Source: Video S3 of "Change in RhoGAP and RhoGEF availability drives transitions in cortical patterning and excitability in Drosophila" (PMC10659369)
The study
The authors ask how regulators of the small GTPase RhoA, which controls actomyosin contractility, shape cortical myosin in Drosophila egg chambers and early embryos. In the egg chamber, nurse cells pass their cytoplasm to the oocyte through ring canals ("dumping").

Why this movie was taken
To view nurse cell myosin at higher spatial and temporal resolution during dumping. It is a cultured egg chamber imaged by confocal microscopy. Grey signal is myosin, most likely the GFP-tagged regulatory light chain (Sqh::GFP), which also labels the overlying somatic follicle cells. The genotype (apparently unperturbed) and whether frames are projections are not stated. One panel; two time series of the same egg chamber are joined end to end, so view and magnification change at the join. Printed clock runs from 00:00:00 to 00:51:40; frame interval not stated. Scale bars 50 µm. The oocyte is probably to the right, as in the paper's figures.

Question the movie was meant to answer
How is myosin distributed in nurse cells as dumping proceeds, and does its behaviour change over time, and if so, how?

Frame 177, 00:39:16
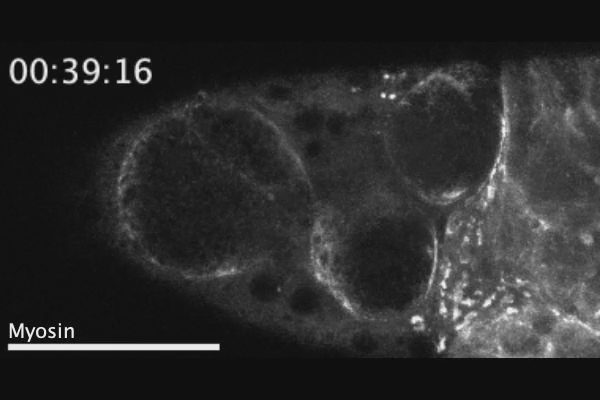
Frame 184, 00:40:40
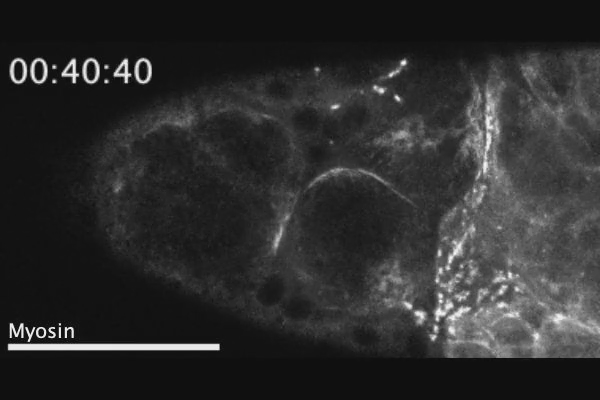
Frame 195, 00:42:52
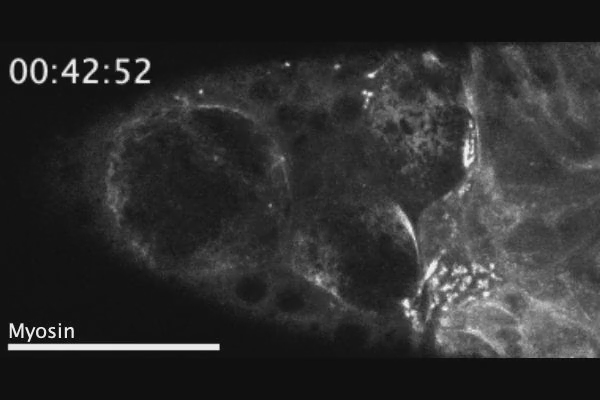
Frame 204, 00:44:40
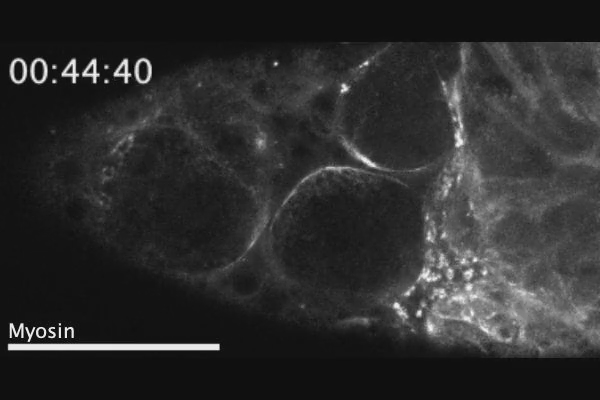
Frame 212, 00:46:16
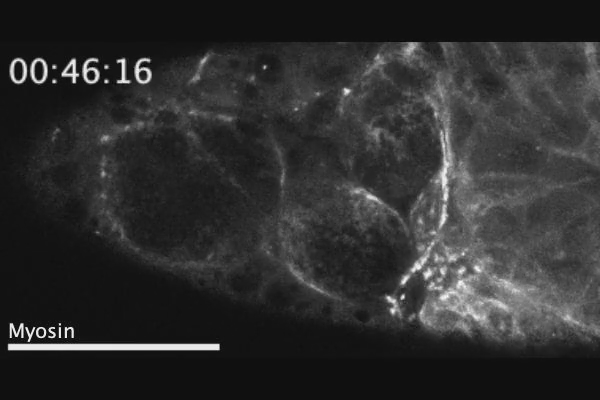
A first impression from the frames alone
Myosin arc forms on cortex that has just been stretched by swelling. Seen: by about 00:40:28 the middle cell has swelled and carries a fresh top arc. At 00:43:40-00:44:04 an arc forms as the top rises almost 10 µm. Around 00:47:52 an arc appears only after the cell has swelled to about 37 µm, and it is a clean crescent by 00:48:40. This repeated order suggests that stretch or bulging may help trigger the next RhoA-myosin recruitment, so the pulse would not be purely a chemical clock. Neighbour contraction could then set the timing. Alternatives: an ordinary wave reaching the top at that phase, or the expanded cell simply presenting its cortex edge-on. Three cycles in one cell cannot separate these.

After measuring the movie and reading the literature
Myosin arcs begin where the cell bulges most
In one fly nurse cell, 8 of 9 tracked myosin arcs on the top edge first appeared at the arc's outermost position and then moved inward, but no test in these movies shows that stretching triggers them, and a self-running contraction wave would look the same.

The test this idea needs, stretching one nurse cell while watching RhoA and the membrane, cannot be run on these movies. Swelling before the arc was visible in only 1 of 3 cycles. The trigger claim is therefore untested.

Nurse cells squeeze their last cytoplasm into the oocyte with travelling bands of myosin. The first reader saw that in the middle cell a myosin arc appears on the upper edge just after that edge has bulged, and suggested that stretch starts the next pulse.

The arcs are real. In 3 of 3 cycles of the second series (frames 180, 199 and 220, about 4 minutes apart) the arc is first seen at its highest position and sinks 4.3-4.5 µm in 48-72 seconds while strengthening 2.4-4.6 fold. In the first series 5 of 6 tracked arcs do the same and one stays nearly still, making 8 of 9 in this one cell; a second tracking strip was usable for only 2 of 6. In another egg chamber with germline-only myosin heavy chain, 4 of 5 arcs drift inward by eye and the first is nearly still.

One detail is wrong: at 43:40-44:04 the top does not rise almost 10 µm; the arc falls 2.4 µm. In cycles 1 and 2 the edge cannot be seen before myosin marks it. Grey material opens between the cells at frames 223-228, so movement through the focal plane contributes.

The order does not show a trigger. An edge that contracts when myosin arrives and refills when it leaves must be most extended just before the next arrival. Top and bottom rim myosin alternate (-0.72 at two frames' lag), and one of five arcs in Video S4 clearly runs round the rim across a top edge that hardly moves. I favour recurrent waves with passive refilling (about 80%, inferred). Stretch remains possible (about 12%): in cycle 3 filling does come first. Correlation with the neighbour's rim gave no fixed lag (0.35 at -4, 0.48 at +14; about three cycles).

The source paper describes this movie as a progression to waves with greater deformation and shows this cell in Fig S2B. I found no measurement of arc onset against bulging. Follicle-cell myosin oscillation is reported to be independent of cortical tension, while mechanical tuning of Rho pulses is known in mammalian cells. What is left as new is a phase relation in one cell, with an ordinary likely cause.

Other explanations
1. Stretch or bulging helps trigger the next pulse (about 12%). Needed tests: (a) imposed stretch of one cell, (b) RhoA sensor plus membrane marker in 3D, (c) many cycles relating stretch size to delay. None can be run on these files. For: 8 of 9 tracked arcs start outermost; filling precedes the arc in the 1 cycle where it is visible; the lower-left rim and, by eye, the posterior cell's lower edge look similar. Against: the autonomous wave predicts the same; 1 of 6 series-1 arcs and 1 of 5 S4 arcs form on a nearly still edge (the first may be a follicle-cell spot; what happened before the S4 clip began is unseen); in cycle 3 the filled cell waits about 36 s.

2. Section effect (about 8% as full cause; certainly contributes). For: the border is seen only when myosin marks it; en-face mesh; grey gap at 223-228. Against: arc-free borders at frames 217-219 and 2.4-4.6 fold strengthening along a continuous border.

3. Neighbour contraction sets timing (variant of 1). Middle top rim against posterior bottom rim: 0.35 at lag -4, 0.13 at 0, -0.25 at +4, 0.48 at +14 (window edge), about three cycles. No clear fixed lag.

4. Follicle-cell myosin. Unlikely for large arcs: Video S4 shows them with germline-specific Zip::GFP (paper).

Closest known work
Nearest: PMC10659369 (opened; source). Same movie, waves and link to deformation. Left as new: only the phase relation, arcs starting outermost in 8 of 9 tracked cases in one cell.
PMC5865161 (opened, passages): follicle-cell basal myosin oscillation reported as not controlled by cortical tension but by a ROCK-myosin phosphatase oscillator. Different cell type; speaks against a general stretch trigger.
PMC7710677 (opened, passages): Rho-GEF-H1 pulse network in mammalian cells; cites earlier work that pulse frequency depends on matrix elasticity. Mechanical tuning of Rho pulses is known; different cells and GEF.
PMC12148041 (opened, passages): actomyosin waves deform fly fat body cells; the passages read treat waves as cause of deformation.
PMC5354522, PMC9000090 (openings only): RhoA pacemaker in C. elegans; excitable RhoA with an active gel.
The earlier nurse-cell wave study, recalled as the paper's reference 13, did not come up in checks and was not read.

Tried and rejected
- Tracking the top border before the arc: fails where myosin is absent; jumps in checks outside arc periods were discarded.
- Second series-1 strip (-15): clean for only 2 of 6 arcs, not counted.
- Cross-correlation of middle top with posterior bottom: no clear fixed lag.
- Still spot at frames 62-72 as a no-stretch counterexample: may be follicle-cell signal, weak.
- Whole-cell area: not segmented, because the outline vanishes with the myosin.
- Wild-type Video S1: arcs move, not scored.
- Fixed bright band at about 70-130 degrees in the S4 polar map: likely panel edge or printed clock, not myosin.

